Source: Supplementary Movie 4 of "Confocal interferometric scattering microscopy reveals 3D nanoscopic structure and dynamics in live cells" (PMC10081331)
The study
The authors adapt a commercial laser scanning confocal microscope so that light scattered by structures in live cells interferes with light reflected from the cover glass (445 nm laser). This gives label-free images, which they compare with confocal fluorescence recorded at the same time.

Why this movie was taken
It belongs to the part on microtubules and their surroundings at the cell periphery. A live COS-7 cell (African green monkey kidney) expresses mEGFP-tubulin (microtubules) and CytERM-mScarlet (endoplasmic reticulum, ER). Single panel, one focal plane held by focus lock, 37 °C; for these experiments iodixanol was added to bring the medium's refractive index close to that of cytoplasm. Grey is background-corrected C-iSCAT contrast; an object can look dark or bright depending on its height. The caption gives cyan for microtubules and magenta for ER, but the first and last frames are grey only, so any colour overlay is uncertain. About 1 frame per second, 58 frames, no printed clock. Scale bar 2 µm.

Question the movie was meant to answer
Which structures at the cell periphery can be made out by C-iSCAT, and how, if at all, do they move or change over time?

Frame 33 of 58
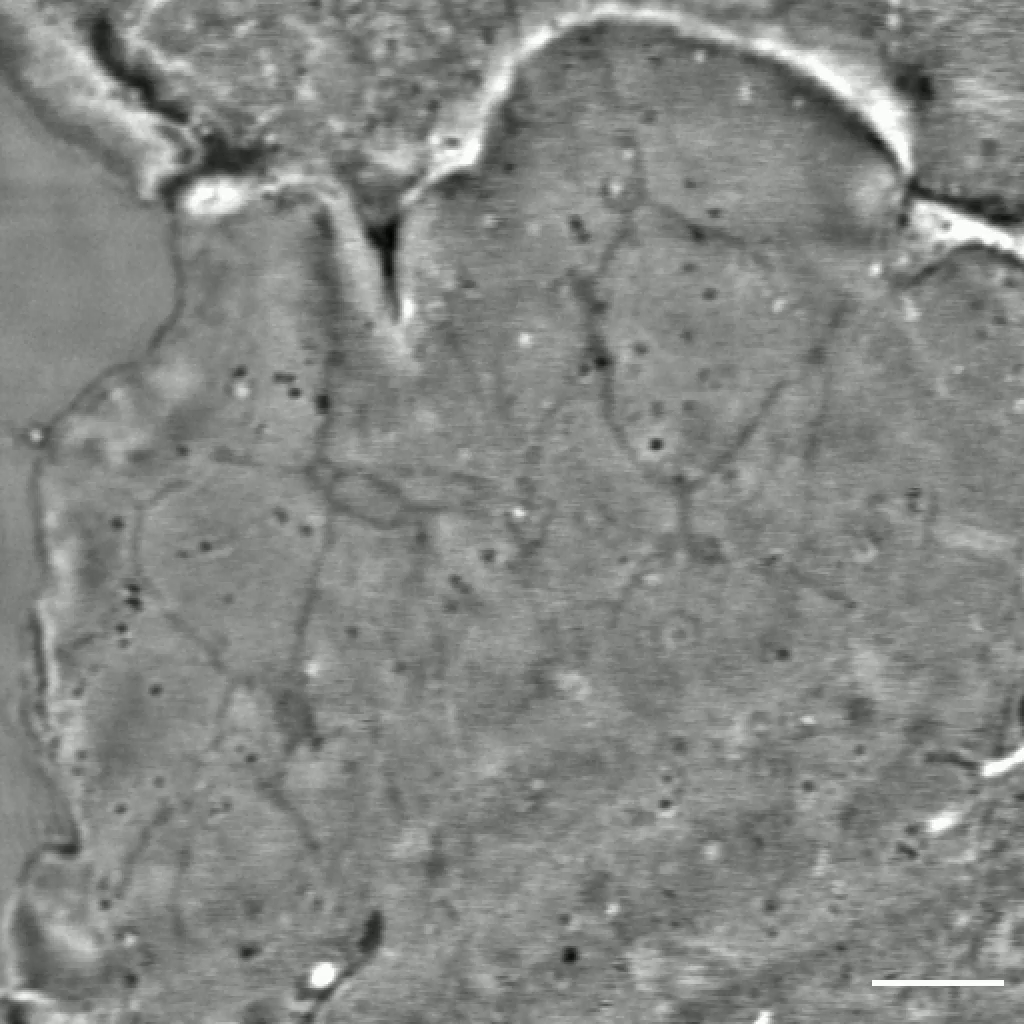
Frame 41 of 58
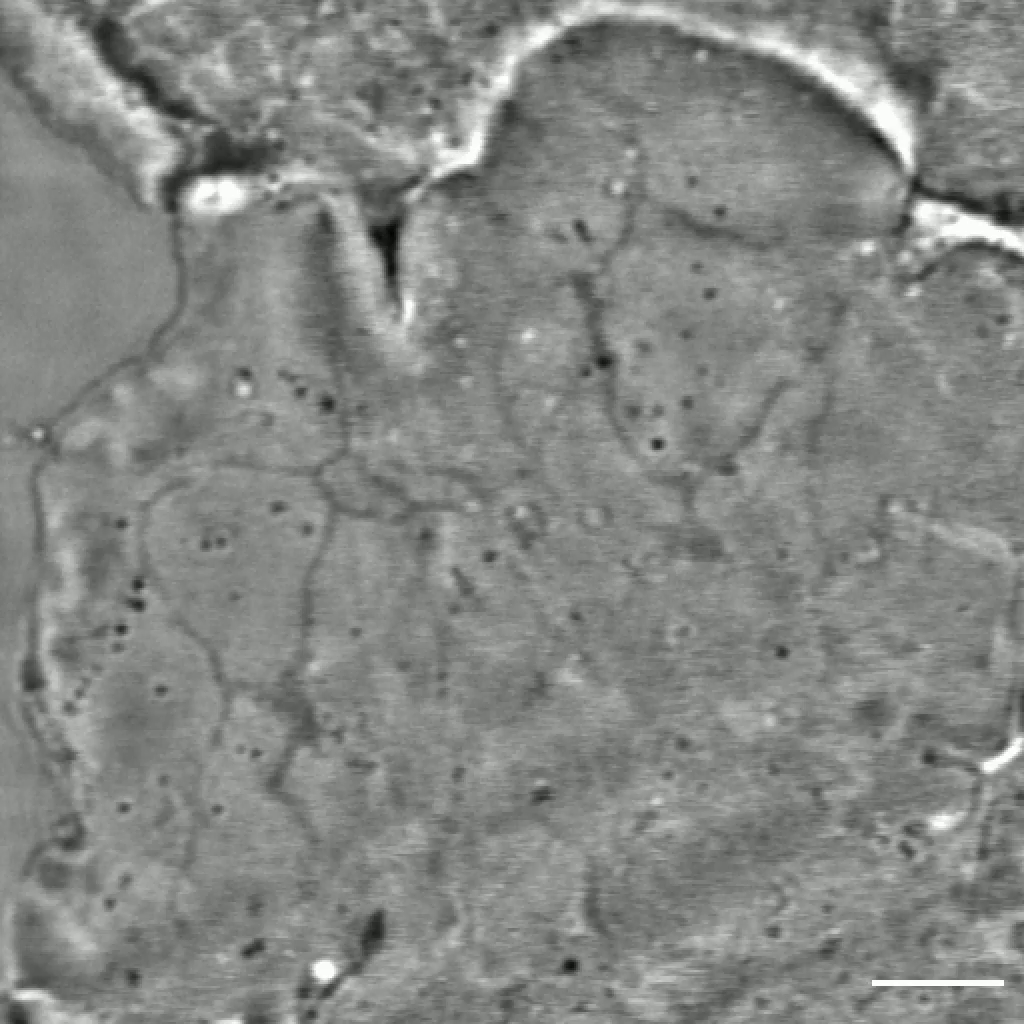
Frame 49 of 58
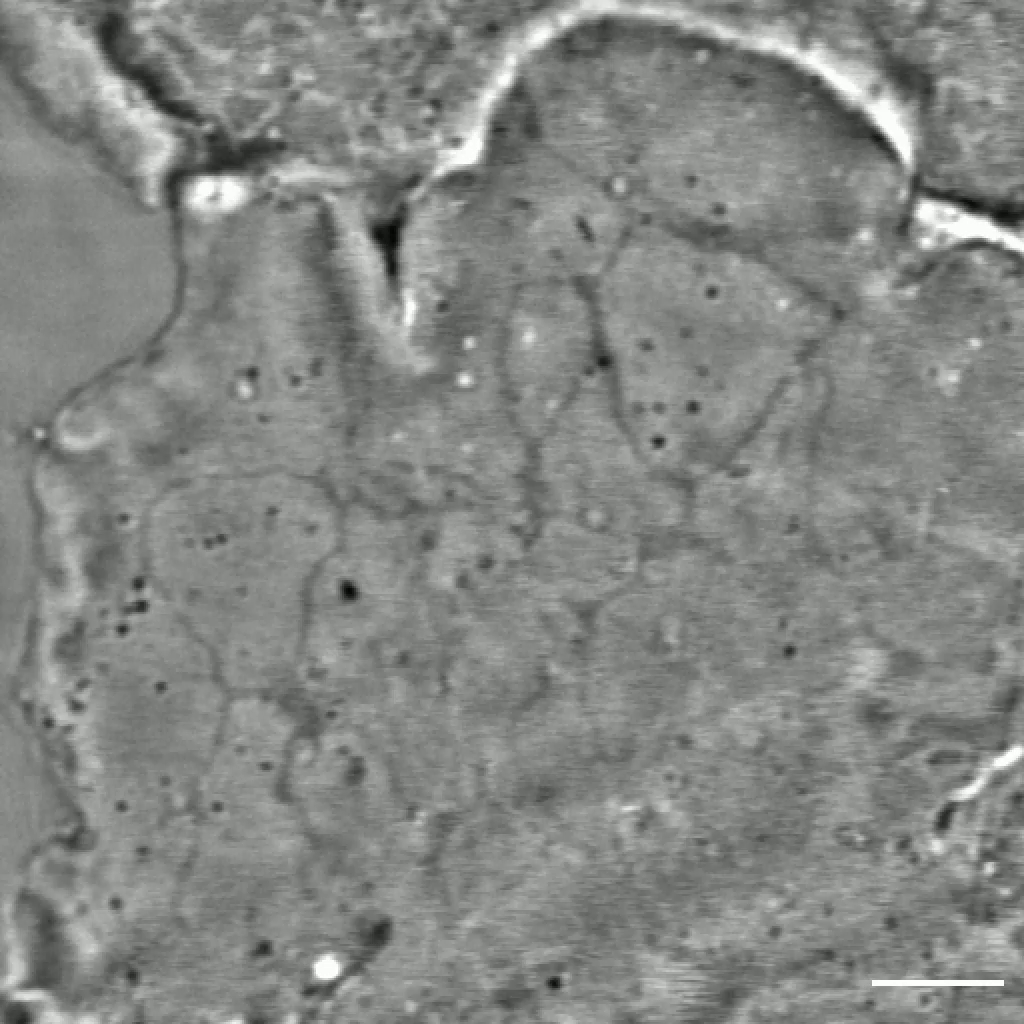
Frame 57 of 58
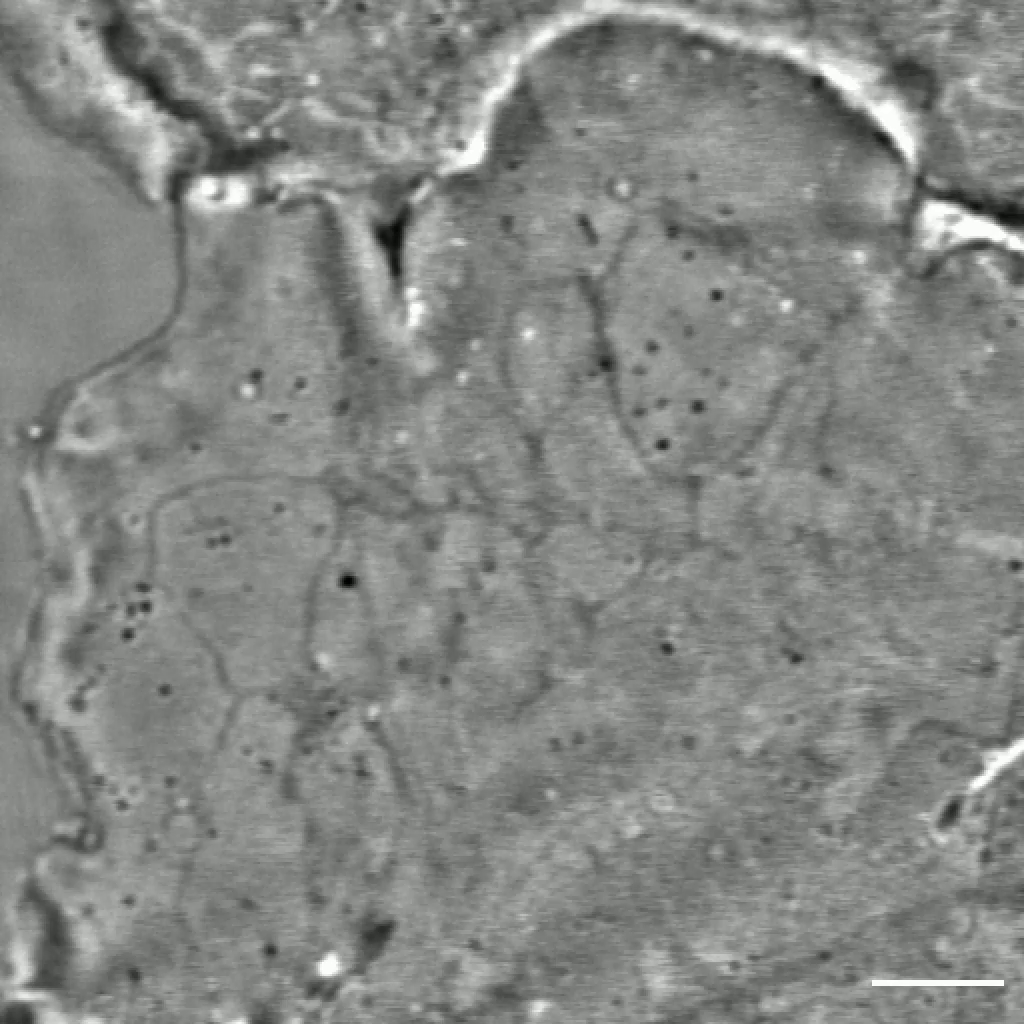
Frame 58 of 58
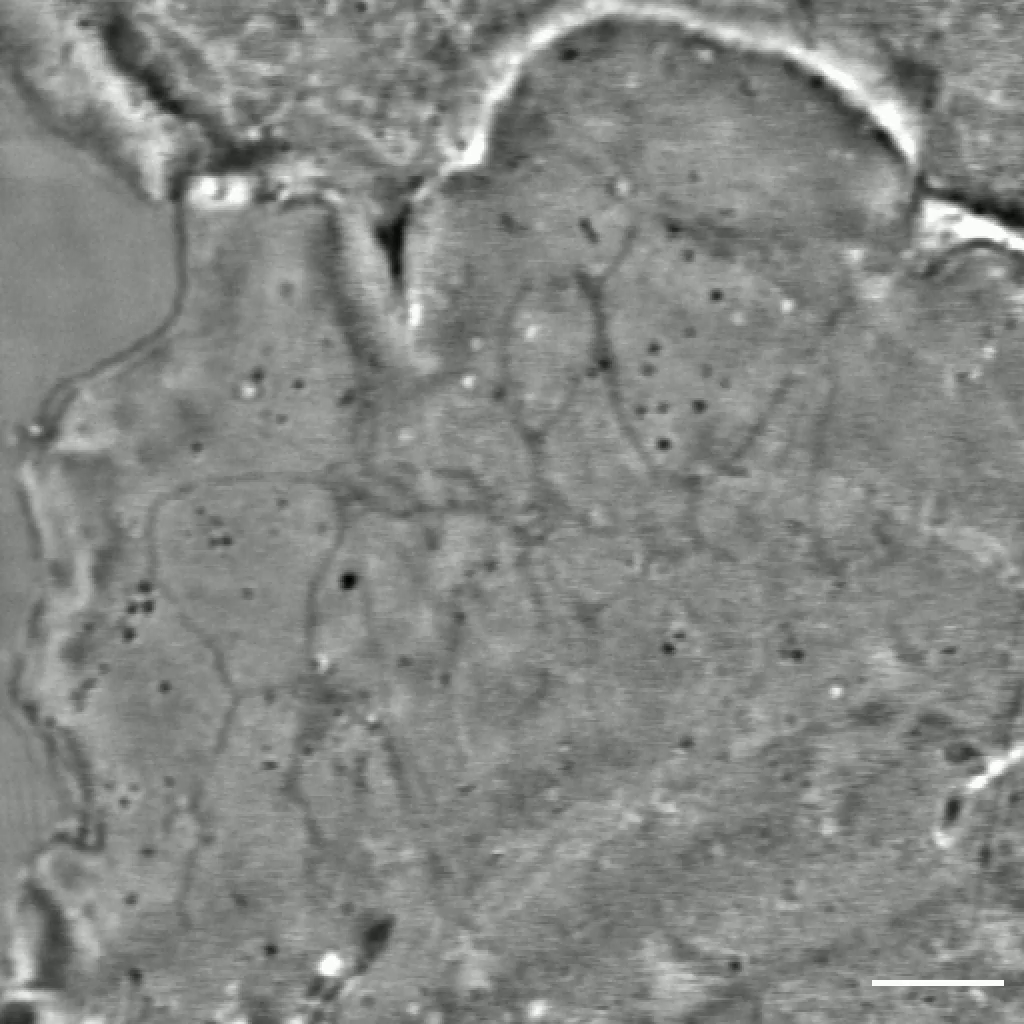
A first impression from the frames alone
A straight line pair appears behind the running vesicle and fades within about a second. In frame 48 two roughly parallel, straight vertical lines run from below the cleft to the vesicle. Frame 46 shows only a dark streak there, and frame 49 only a faint one. One line may be the lengthwise ER tubule. The second could be an ER tubule or membrane tether drawn out by the cargo (hitchhiking), the microtubule track pulled briefly to a favourable height, or the ER tubule itself swinging sideways. ER hitchhiking on motile organelles is known from other work, but catching it by scattering alone next to a tracked cargo would be unusual. The link to the cargo is inferred from timing and position.

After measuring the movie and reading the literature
Moving vesicle may briefly drag out an ER loop
In one event in one cell, a second line as dark as a membrane tubule appears for one or two frames between a moving vesicle and the cell's membrane network while a short side branch of that network goes missing, which fits the vesicle pulling the branch out and losing it, but pulling itself was not tested.

This is one event in one cell, clear in one frame. The decisive test, ER fluorescence at that moment, cannot be run, because the colour overlays use a frozen first frame. The test for absence without moving cargo came out partly against: a weaker second line passes the stationary vesicle in frame 56.

At the edge of a COS-7 cell, a dark vesicle leaves a spot beside a lengthwise ER tubule and moves inward. The first reader saw two straight lines behind it in frame 48. In the lower half of the claimed course this is real. Between the ER loop and the vesicle, a second line runs 0.33 µm to the right of the tubule and is about as dark (path score 14.8 against 15.4). Only 2 of 58 frames, 48 and 56, exceed 4.1 at that place, while the same measure finds the known tubule in all 58. The line is partly formed in frame 47 and absent in 49. Nearer the cleft, both lines are older structures.

The informative detail is what goes missing. A short ER bridge joining tubule and loop has depth 20-30 until frame 45, is hidden by the vesicle in 46, falls to 6 and 3 in frames 47 and 48, and returns to 16 and 26 in 49 and 50. The two lines end on either side of the vesicle. The simplest reading is that the cargo caught the bridge, drew it into a narrow U and lost it. That the line is ER, that it is attached and that it is pulled are inferences. The vesicle's steps (0.30, 0.29, then 0.47 µm) are too few to show a load.

Coincidental ER remodelling is the serious rival. Besides frame 56, the bridge weakens again in frames 54-56 without a run, the tubule's sideways shift did not recover, and close parallel tubules occur in Movies 6 and 7 without obvious cargo. A microtubule rising into focus is less likely: the vesicle follows a tubulin line from the first frame, but the new line is as dark as ER, and the paper gives microtubules one sixth of ER contrast.

There is no independent repeat. Movie 5 is a crop of the same recording, and none of four candidate runs viewed in Movie 2 gave a clear second case. Fig. 4 and the text passages read describe ER sliding and vesicle transport separately. That ER tubules attach to moving organelles and that junctions slide back under tension is established. This is a plausible single label-free case of a known process.

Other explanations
1. Spontaneous ER remodelling (junction sliding, loop opening, tubule sliding along a microtubule) coinciding with the run: about 27%. For: the loop changes constantly; frame 56 shows a similar line without a run; the bridge weakens in 54-56; parallel tubules occur without obvious cargo in Movies 6 and 7. Against: the line's end follows the vesicle in 47-48 and the bridge is back in the next frame.
2. Microtubule track at a favourable height: about 8%. For: path and parking place of the vesicle match a tubulin line in the first-frame overlay (cyan peak x 341 at y 545, 349 at y 585). Against: as dark as ER rather than one sixth; at y 515-525 the tubulin peak was at x 331-332, about 22 px left of the line after allowing 4 px drift; does not explain the lost bridge. Caveats: contrast depends on height, microtubule contrast was not measured in this movie, and the microtubule may have moved in 48 s.
3. New membrane tubule from the vesicle, or a new tether beside an unchanged bridge: about 3%. Against: the bridge is missing in frame 48.
4. Scan, background-correction or noise artefact: about 2%. Against: orientation, path score, stable drift.
5. The lengthwise tubule swinging sideways: excluded as the whole account, since both lines coexist in frame 48.

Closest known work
Nearest paper opened: PMC11494354 (by keyword; ER as an active liquid network, COS-7). It states that ER tubules grow by attachment to motile organelles (endosomes, lysosomes, mitochondria) and that membrane tension makes junctions slide and loops shrink. Same: the mechanism proposed here. Differs: fluorescence and modelling. What is left as new: one label-free view of a possible short, failed pull on an existing bridge.
PMC10081331 (source, opened by keyword): label-free ER sliding and cargo transport, reported separately.
PMC7744115 (Lu 2020, lysosomes regulate the ER network): tried, not in the open collection; known only as cited in PMC11494354.
PMC3608491 (Friedman 2013, ER-endosome contact): known only from that citation, not opened.
PMC11318672 (mitochondria hitchhiking with tubular ER) and PMC10645962 (interferometric cargo tracking): search abstracts only, not opened.

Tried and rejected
Upper pair as part of the event (rejected, present before). Movie 5 as an independent repeat (rejected, same recording). Fluorescence check at frames 44-50 (not possible, overlays of a frozen first frame). First line-depth table was confounded because the search window caught the left tubule; replaced by the best-path score. Automated search for other cargo runs was dominated by mislinked spots (main movie: 165 spots per frame, 395 'runs'), so no rate is claimed. Slowing of the cargo as proof of load: rejected, only three steps.

